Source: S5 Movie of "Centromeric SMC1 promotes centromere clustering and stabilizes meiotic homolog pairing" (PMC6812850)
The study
The authors use a Drosophila mutant, Mcm5[A7], to ask how homologous chromosomes pair and how pairing is maintained in early meiosis. Part of the work films centromeres in living ovaries, in wild type and mutant, in 8-cell germline cysts, the stage just before meiosis begins.

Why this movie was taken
It is the wild-type example, showing a single nucleus of one 8-cell cyst. Centromeres carry CID::RFP (magenta; CID is the fly CENP-A). The fusome, which was used to identify cyst stage and as a position reference, carries Par-1::GFP (green) and may be seen only at the edge of this close-up. The white circle marks the nucleus. Live ovarioles in oil were imaged by spinning-disc confocal with a 100x objective at about 25 °C; 12 slices 0.5 µm apart, displayed as a projection. One panel; frames every 10 s, clock in min:s from 00:00 to 03:20. No scale bar in the frames.

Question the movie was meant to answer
How do the centromere signals behave over time within a wild-type nucleus at this stage, in position and in arrangement relative to one another?

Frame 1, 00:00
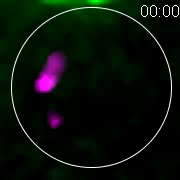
This germline nucleus is one of eight sister nuclei in a cyst about to enter meiosis, when homologous chromosomes must find and hold their partners. Each nucleus is diploid, with four chromosome pairs and so eight centromeres, all marked by CID::RFP, the centromeric histone. The cyst's cells are joined by the fusome, a branched, membrane-rich organelle; its Par-1::GFP signal lies just outside the nucleus. In earlier work on this stage, centromeres sat at the nuclear envelope and were moved by cytoplasmic microtubules and dynein, acting through SUN–KASH proteins that span the envelope. That motion is thought to help homologous centromeres meet. The movie asks how far centromeres travel in a wild-type nucleus, and whether they join, separate or stay together.

At the start, the centromeres are already grouped: CID forms only about three resolvable signals, all in one half of the nucleus. A strong focus adjoins a weaker, elongated one, and a small focus stands apart. Fewer signals than eight suggests that several centromeres are paired or clustered, and the strong focus probably holds more than one. The projection could also merge centromeres lying at different depths, and one frame cannot show whether the adjoining pair is physically connected or moving.

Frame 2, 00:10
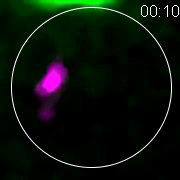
The centromeres shift relative to one another within 10 s, so this group is mobile even though it stays in the same half of the nucleus. The strong focus and its weaker neighbour now form one more compact CID mass with its brightest part in the middle, so these centromeres have either drawn closer or come to overlap in depth. The separate focus has moved by about a fifteenth of the nuclear diameter and lies nearer the mass, dimmer and joined to it by a faint CID haze. That haze need not be a physical link, because a centromere moving while the slices are collected could blur in the same way.

Dynein pulling through the envelope is a plausible cause, but the frames show no motors or microtubules, and nuclear rotation could also change these projected spacings. The closer grouping fits centromeres meeting or staying associated, but one interval cannot show lasting pairing.

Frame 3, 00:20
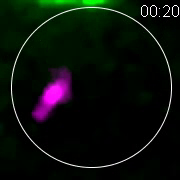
The centromeres keep moving as a loose group, and the strong cluster has closed in on the small outlying focus. The brightest CID signal travels about a twelfth of the nuclear diameter in 10 s, away from the fusome, while the outlier shifts less than half as far, in a different direction. Such unequal motion rules out simple drift of the whole nucleus, though rotation could still contribute. The gap narrows by roughly a third, and a stronger, continuous CID bridge now joins the two, so they have probably come close to touching; overlap in depth remains possible.

On the fusome-facing side, weaker CID signal extends from the cluster. It may be another centromere lagging behind or loosening from the group, or blur from motion during the stack. The bright core stays intact while its neighbours rearrange, which suggests that its centromeres move together, probably already paired or clustered, with weaker associations around them.

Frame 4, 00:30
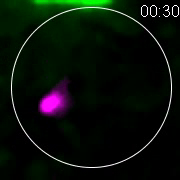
The centromeres gather into a single compact group, with the small outlier no longer resolvable from the strong cluster. The bright CID core moves about a sixteenth of the nuclear diameter further from the fusome, in nearly the same direction as before though somewhat more slowly, and reaches the outlier, which must also have shifted inward. This extends the approach of the last 20 s, so the centromeres have probably met. They could still lie at different depths, since rotation of the nucleus can line them up in projection, and the core is too bright to show whether the outlier's CID has been added to it.

The weaker CID signal on the fusome-facing side shortens and follows the core, which fits a centromere lagging behind better than one breaking away. A fainter shoulder toward the nuclear centre persists, so the group probably still contains loosely associated centromeres. Whether this contact lasts will distinguish stable clustering from a passing encounter.

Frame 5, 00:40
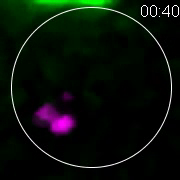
The compact centromere group opens out within 10 s into three CID signals: a bright focus, a weaker one still joined to it, and a small faint one now separate on the fusome-facing side. The earlier reading that the outlier had probably met the cluster now needs softening, because the single mass was either a brief encounter or centromeres stacked in depth. The saturated core has also shrunk, as expected if overlapping signals have come apart.

All three signals lie further from the fusome. If the bright focus is the former core, it moved about a seventh of the nuclear diameter, roughly twice its previous step; the signals could, however, have exchanged identities while merged. The faint focus probably corresponds to the trailing CID signal, which supports a distinct lagging centromere.

Nuclear rotation carrying centromeres at different depths could explain both the shared direction and the altered spacing, perhaps with independent pulling on individual centromeres. Even so, the centromeres remain neighbours on the same side of the nucleus.

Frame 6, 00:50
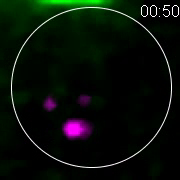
The centromeres separate further: the weaker signal that was joined to the bright focus has come away, leaving three distinct CID foci with no visible bridge. Its gap from the bright focus grows about 1.7-fold in 10 s. The association seen earlier was therefore either a weak contact or overlap in depth, not a stable bond.

The bright focus moves about a thirteenth of the nuclear diameter and the faint one about a ninth, in roughly the same direction, while the detached focus moves less and back toward the fusome. Drift of the whole nucleus cannot do this. Rotation can carry centromeres on different parts of the envelope along different projected paths, so it could account for much of the divergence; some separate pulling is possible but not shown.

The detached focus is now smaller, while the bright one has a broader core and a new shoulder on its leading side. Some CID may have stayed with the bright focus as the mass split, though motion blur or a depth change could contribute. The bright focus itself remains compact, consistent with stably paired or clustered centromeres.

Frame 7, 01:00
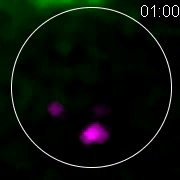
The centromeres now sweep in broadly the same direction, around the nucleus and slightly away from the fusome, but at different speeds. The bright CID focus and the faint one nearer the nuclear centre each travel about an eighth of the nuclear diameter in 10 s, while the third, more lateral focus covers only about a twentieth. The fusome edge barely shifts, so this is not drift of the whole cyst. The shared direction brings nuclear rotation back as a likely contributor, with local pulling through the envelope perhaps adding to the unequal steps.

The bright and faint foci travel almost together and their gap narrows by about a fifth, whereas the lateral focus falls behind, its gap from the bright one widening about 1.3-fold. The bright focus becomes lobed with a smaller saturated core, probably several centromeres shifting within one cluster, though motion blur could contribute. The faint focus dims, more likely from movement in depth or blur than loss of CID.

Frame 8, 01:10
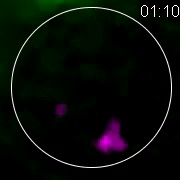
The main centromere cluster loosens internally while a neighbour appears to join it. CID now forms a three-lobed mass: a bright core, a weaker lobe on its leading side, and an arm pointing back toward the nuclear centre where the separate faint focus would be expected. That focus has probably closed on the core, their spacing falling by about a quarter, though overlap in depth or blur could supply the bridge. The leading lobe extends the lobing seen 10 s earlier, so the bright focus probably holds at least two centromere groups that can shift without parting.

The core moves about a tenth of the nuclear diameter, further from the fusome, while the lateral focus covers only about a thirtieth and falls further behind. Rotation could produce such unequal projected steps if the foci lie at different depths; separate pulling remains possible. The core's peak falls, yet the three-lobed mass keeps nearly all its CID, as expected if its centromeres spread apart. The lateral focus loses about half its signal, more likely by moving in depth than by losing CID; fading of the fluorophore adds little over one 10-s step.

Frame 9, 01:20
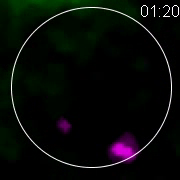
The main centromere cluster draws together again as it is carried to the nuclear edge. The three-lobed CID mass becomes a broad, bright, two-lobed core with a dim shoulder facing the nuclear interior. The leading lobe has probably closed on the core and the arm has folded in. The strongly labelled area nearly doubles while the CID of the whole mass hardly changes, so the same centromeres are packed, or overlap, more closely. The lateral focus also recovers brightness, so some of its earlier dimming was movement in depth. The loosening 10 s earlier was therefore reversible, as expected if these centromeres stay associated with some slack.

The core moves about a ninth of the nuclear diameter and the lateral focus, formerly the laggard, now about a tenth, while the fusome edge stays nearly fixed. The lateral focus heads mainly away from the fusome and the cluster more sideways, partly as nuclear rotation would produce. Their gap still widens about 1.15-fold, so separate pulling or different depths probably contribute. The peripheral position fits envelope attachment, although the circle is only a drawn outline.

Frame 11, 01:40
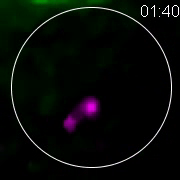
The main centromere cluster reverses course and makes its largest displacement so far, closing on the lateral focus it had been leaving behind. For the first 10 s it only edges inward, about a twentieth of the nuclear diameter, with a dim CID lobe trailing at the nuclear edge. It then jumps more than a quarter of the diameter, toward the fusome and the lateral focus. The lateral focus takes only small steps, so the gap more than halves, and a faint CID bridge now spans it.

Such a burst suggests active pulling, probably by dynein, rather than diffusion. Ending near mid-nucleus need not mean leaving the envelope, because a centromere sliding over its upper or lower surface would project there. Rotation alone fits poorly: two foci fixed on a turning envelope would keep their spacing over its surface, and no choice of upper or lower surface preserves it here. The cluster probably moved relative to its neighbour, unless the two signals exchanged identities during the long step.

The cluster's compact core survives the jump, consistent with stable association. The trailing lobe is no longer distinct: it may have rejoined the core, form part of the bridge, or have moved out of the imaged depth. Motion blur could also supply the bridge.

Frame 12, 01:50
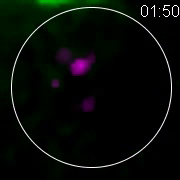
The centromeres make a second large move, crossing into the fusome-facing half of the nucleus and spreading into four separate CID foci. The brightest focus, probably the main cluster, travels about a quarter of the nuclear diameter in 10 s, while the fusome edge barely shifts. If the small focus is the former lateral one, it made almost the same move and their spacing grew only about 1.2-fold. That would point to nuclear rotation, here through roughly 30 degrees and probably driven by dynein through the envelope, more than to separate pulling. Identities are uncertain over steps this long, however.

Two further dim foci appear: one ahead of the cluster, the other near its former position. They may be centromeres released from the cluster, whose peak has dimmed by about a fifth, or ones rotated into the imaged depth. The bridge has gone, so it was transient or blur. Four foci could represent four paired centromeres, but the main focus is much brighter and has a side arm, so it probably still holds several centromeres.

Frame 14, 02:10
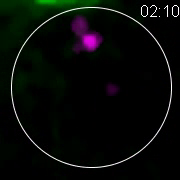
The centromeres travel on together toward the fusome-facing edge, fast and then slow. In the first 10 s the main cluster covers about a tenth of the nuclear diameter and the small focus makes almost the same step, while the dim leading focus goes further, about a sixth. In the next 10 s the first and last slow to about a twentieth and a fifteenth, and the fusome barely moves. This shared run, after the main cluster was near the opposite side 50 s ago, best fits nuclear rotation, probably dynein-driven.

Within it, spacing stays flexible: the gap between the main cluster and the leading focus widens about 1.4-fold, still crossed by a faint CID bridge, then closes again as the bridge strengthens. The small focus fades and may have become the cluster's new side lobe, while the trailing focus disappears and a faint one reappears nearly a fifth of the diameter away, probably through depth changes.

The cluster's bright core returns, so its earlier dimming need not mean that centromeres had left it.

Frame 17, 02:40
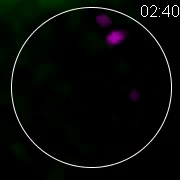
The centromeres make one last small step toward the fusome, then sweep sideways along the nuclear edge, keeping nearly the same arrangement. The main cluster, the leading focus and the faint lone focus each end about a seventh of the nuclear diameter away, in similar directions. Their paths differ, though: the main cluster moves about a twentieth in each of the first two intervals, first fusome-ward and then sideways, and then an eighth, whereas the lone focus slows. Rotation of the nucleus, probably dynein-driven, best explains the shared sweep, but the fusome's Par-1 dims at the end, so some drift of the cyst is harder to exclude.

The leading focus blends into the main cluster, is only a lobe of it 10 s later, then separates cleanly to almost its original spacing, suggesting a brief contact or overlap in depth. The side lobe is absorbed into this mass and does not reappear; it may have joined the cluster or changed depth. The lone focus nearly vanishes and returns, supporting movement in depth. The main cluster remains one compact focus, consistent with stable association while looser neighbours come and go. Its gradual dimming is at least partly photobleaching and need not mean lost centromeres.

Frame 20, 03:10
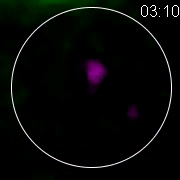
The centromeres leave the fusome-facing edge and move back toward mid-nucleus, fast and then slow. The main cluster covers about a sixth of the nuclear diameter in the first 10 s, then about a fifteenth, then barely a thirtieth. The lone focus first shifts slightly another way, then makes a tenth-diameter step away from the fusome before slowing too. The fusome's Par-1 brightens again with its edge little moved, so cyst drift cannot explain this return. Nuclear rotation, probably dynein-driven, could carry the group, but the mismatched timing suggests local pulling or different depths as well.

The leading focus keeps an almost constant gap from the cluster for 20 s while swinging partway around it, as if loosely tethered. It then fades into the cluster, by contact or overlap in depth. An arm appears on the cluster's side away from the fusome, perhaps the absorbed side lobe re-emerging. The cluster ends broader and dimmer, from internal loosening or blur, but still intact.

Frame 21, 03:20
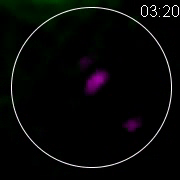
The centromeres keep moving away from the fusome, now nearly in step. The main cluster covers about a seventeenth of the nuclear diameter and the lone focus about a thirteenth, their spacing barely changes, and the fusome edge stays put. Rotation of the nucleus, probably dynein-driven, fits this shared motion. The lone focus brightens about twofold, probably by moving in depth.

A faint CID focus reappears on the cluster's fusome-facing side, probably the leading focus that had faded into it, so that merger was a brief contact or overlap in depth. The cluster becomes about twice as long as wide and its arm is no longer distinct, suggesting centromere groups side by side. Its long axis lies oblique to its path, so motion blur alone explains this poorly.

Over 200 s, these wild-type centromeres travel across much of the nucleus, yet CID stays in a few foci, never eight. Total CID signal has fallen to about a third by now, mostly from photobleaching, so a weak single centromere could be missed late on. A persistent bright cluster with neighbours that come and go fits stable pairing or clustering, though individual homologs cannot be identified here.

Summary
In this wild-type germline nucleus, just before meiosis, the centromeres travel widely yet remain in a few groups. CID::RFP resolves into one to four signals, never the eight expected if every centromere lay apart. Earlier counts in 8-cell cysts averaged 3.6 foci, mainly through homologous pairing (PMC3868581), so this nucleus is typical. From 00:00 to 00:30 three signals converge into one compact mass, which opens out again by 00:50. From 01:00 to 01:20 the main cluster sweeps to the nuclear edge far from the fusome, loosening into three lobes at 01:10 and then compacting. Two large steps by 01:50 carry it back toward the fusome, and it comes closest to the fusome-facing edge at 02:20. It then moves along that edge until 02:40 and returns to mid-nucleus by 03:20.

Earlier work attributes such motion to microtubules and dynein acting through SUN–KASH proteins. Most shared sweeps here fit nuclear rotation through tens of degrees or less. The 01:30–01:40 jump does not, because the gap to the lateral focus more than halves, so local pulling probably adds to rotation unless identities were exchanged. Neither motors nor the envelope were labelled, so both readings are inferences.

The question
The movie answers this partly. Position is clear: the CID signals move continually and cross much of the nucleus, as 00:00, 01:10, 02:10 and 03:20 show, while the fusome edge stays nearly fixed. Arrangement is also clear in outline: a bright cluster, probably several centromeres, stays recognisable for most of the movie, while weaker foci separate from it (00:50), join or overlap it (01:10, 02:10) and reappear (03:20). Identity is least certain around 00:30–00:40 and 01:40–01:50. CID fades to about a third, mostly by photobleaching, so weak foci may be missed late. Stable pairing is consistent with this but not proved, because homologs are not distinguished, projection hides depth, and this is one nucleus. The study's companion film of one mutant nucleus also shows grouped CID travelling around the nucleus, so movement alone does not set wild type apart.

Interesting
1. The main cluster moves in bursts: mostly small steps, then about a quarter of the nuclear diameter per interval by 01:40 and 01:50. Motors may engage intermittently or in greater numbers. Confidence is moderate, since identity could switch. Faster 3D tracking, with microtubule depolymerisation or SUN–KASH mutants, would test this.

2. The leading focus keeps a nearly constant gap while swinging around the cluster (02:40–03:00), and twice blends with it and reappears (02:40, 03:20). Pericentromeric heterochromatin could be a flexible tether. Confidence is low, because rotation could mimic this. Tracking in 3D with a heterochromatin label, then disrupting that chromatin, would help.

3. CID is shared unequally, with one focus usually much brighter than the rest. Nonhomologous centromeres may share it: in fixed 8-cell cysts, chromosome III and X centromeres associate in roughly a third of nuclei, though homologous pairing is commoner (PMC3868581). Confidence for this nucleus is low to moderate, given depth effects and bleaching. Bleach-corrected CID intensity and chromosome-specific labels in living cysts would show which centromeres the cluster contains.

